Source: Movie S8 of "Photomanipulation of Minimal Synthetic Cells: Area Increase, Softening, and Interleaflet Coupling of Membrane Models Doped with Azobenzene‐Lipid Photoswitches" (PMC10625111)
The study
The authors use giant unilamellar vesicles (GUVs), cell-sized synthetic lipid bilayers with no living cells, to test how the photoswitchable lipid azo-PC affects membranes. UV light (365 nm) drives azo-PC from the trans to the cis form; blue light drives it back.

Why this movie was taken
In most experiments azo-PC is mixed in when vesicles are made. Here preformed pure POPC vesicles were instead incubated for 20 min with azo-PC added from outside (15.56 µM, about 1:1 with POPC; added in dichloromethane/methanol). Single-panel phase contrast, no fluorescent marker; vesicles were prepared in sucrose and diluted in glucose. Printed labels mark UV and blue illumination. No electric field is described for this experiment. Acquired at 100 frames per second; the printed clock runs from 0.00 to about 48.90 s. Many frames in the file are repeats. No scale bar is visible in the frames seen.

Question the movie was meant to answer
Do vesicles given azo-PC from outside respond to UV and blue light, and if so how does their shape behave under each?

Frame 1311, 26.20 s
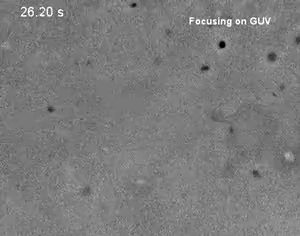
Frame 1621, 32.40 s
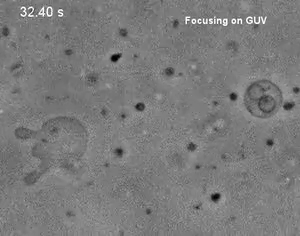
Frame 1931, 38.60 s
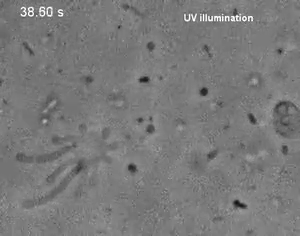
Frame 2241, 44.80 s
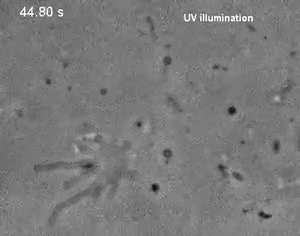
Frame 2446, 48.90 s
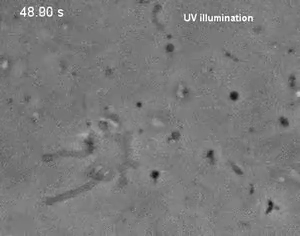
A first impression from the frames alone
The second UV response is polarised and starts from existing protrusions, unlike the roughly all-round first response. Seen: in the first exposure about ten short, round-headed fingers of similar length ring the body. In the second, the two protrusions left after blue light extend directly into the two longest fingers. Further long fingers lie on the same side, while the far side carries only short ones, and the fingers become near-uniform tubes. Inference: the vesicle keeps a shape memory of its first light cycle. Existing necks may avoid the cost of making a new one and act as outlets for expanding membrane, or azo-PC and curvature may have become unevenly distributed. Caveats: the first exposure was watched for less than 1 s after onset, so the length difference may partly reflect time. Polarity within the first 0.5 s is the fairer comparison. Tilt could also foreshorten the far-side fingers.

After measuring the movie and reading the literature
Old vesicle fingers stay longest under UV
In one artificial vesicle the longest tubes under a second UV exposure are the ones that already stuck out, but this was also true in the first exposure, and in the first 0.7 s old and new tubes lengthened about equally all round.

A pure POPC vesicle given azo-PC from outside was lit with UV, then blue, then UV. The first reader saw an all-round first response and a polarised second one growing from existing protrusions, and suggested shape memory or necks acting as outlets.

Limits first. This is one vesicle with two exposures. 3D shape, more cycles, and a neck made beforehand could not be tested. One test I could run, late arc length, came out partly against my reading.

What is seen. In 2 of 2 exposures the vesicle already carried left-side protrusions, and these stayed longest. So the stated contrast is not real at matched times. At 0.7 s, existing tips had moved outward by a mean of 6.1 and 7.8 px and new ones by 9.4 and 11.5 px. Lengths along the tubes agree: old structures gained 17.0 and 25.8 px in the first exposure against a mean of 21.7 px for eight new fingers, and 14.7-24.4 px in the second against 18.3-23.0 px in four cleanly traced new ones. New fingers alone ring the body in both exposures, and in the second the longest point to the far side.

The late phase is less clear. Between 0.7 and 5.2 s, 3 of 3 old structures lengthened by 14-24 px, while of three traceable new fingers one gained 15, one changed little and one shortened. This allows some preferred lengthening of old protrusions. But all that lengthened lie left or below, so side and age cannot be separated; the root position is a hand guess; far-side fingers are out of focus; and the first exposure has no such phase. Most tips moved with the free specks, the lower-left tip 7-10 px beyond, so I infer that much of the lengthening is at the roots as the body empties.

Memory of the first light cycle has its own problem. The lower protrusion is absent when the vesicle returns to focus and buds during blue light, a small departure from the paper's statement that protrusions retract.

None of four other movies opened can test this. Figure 6A shows the same four stages, including the one-sided second response, without comparing sites. PMC6096984 reports, for another switch, that buds may form on different parts of the vesicle in different cycles.

Conclusion: persistence of existing protrusions explains the early pattern (about 70% likely). Whether old necks draw more membrane later is untested.

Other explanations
1. Existing necks act as outlets. For: late lengthening of 3 of 3 old structures against 1-2 of 3 new; longest two tubes are old (2 of 2). Against: no early advantage; a new lower finger (S1) gained as much (+15.0 px); all lengtheners lie left or below, so side and age are confounded. Probability 0.2.
2. Memory of the first light cycle. Against: the lower protrusion arose under blue. The upper may be a fork remnant, unseen for about 4 s. Probability 0.05.
3. Uneven azo-PC or curvature. For: left-sided protrusions in every phase. Against: new fingers all round; the longest new ones at 0.7 s point right. No marker, untested. Probability 0.05 as main cause.
4. Tilt, focus or flow. For: far-side fingers faint and blurred; sample drifts about 3 px/s right, away from the protrusions. Against: tips and specks drift alike, so little sign of drag. Probability 0.4 as contributor to the late one-sided look, 0.05 alone.

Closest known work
Nearest: PMC6096984 (opened by keyword). GUVs with water-soluble F-azo bud under UV and resorb under blue; cycles repeat 'without any significant differences (during different cycles, the buds may form on different parts of the same vesicle)'. Same: bud site compared across light cycles. Differs: other switch, buds fully resorbed, no protrusion left at the next UV. It speaks against a general site memory. Left as new: only that protrusions still present at the second UV stay longest, in one vesicle, which Fig. 6A already pictures.
Also opened, no site analysis in passages read: PMC9780837, PMC9536078, PMC11187966. Six searches returned no title or opening on preferential growth of old protrusions in light-switched vesicles.

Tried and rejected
Automatic segmentation and angular profile: leaked into debris and a dark background patch, so not used. First tip-edge script crashed; its partial output gave exposure 1 fork growth of 11.3-11.8 and -4.1 to 3.2 px; rerun with a changed edge rule. Radial distance from a hand-placed centre at 1931 (long tubes 59.2 to 75.2 and 60.1 to 87.3 px, N 35.9 to 29.5, NE 42.5 to 21.6) not used as growth, since the centre moved 29 px, more than tips or specks. Arc paths for NE and E1 at 1706 followed neighbouring fingers and were dropped. Splice check: brightness falls at frame 211 and is zero from 216; matched windows are steady.

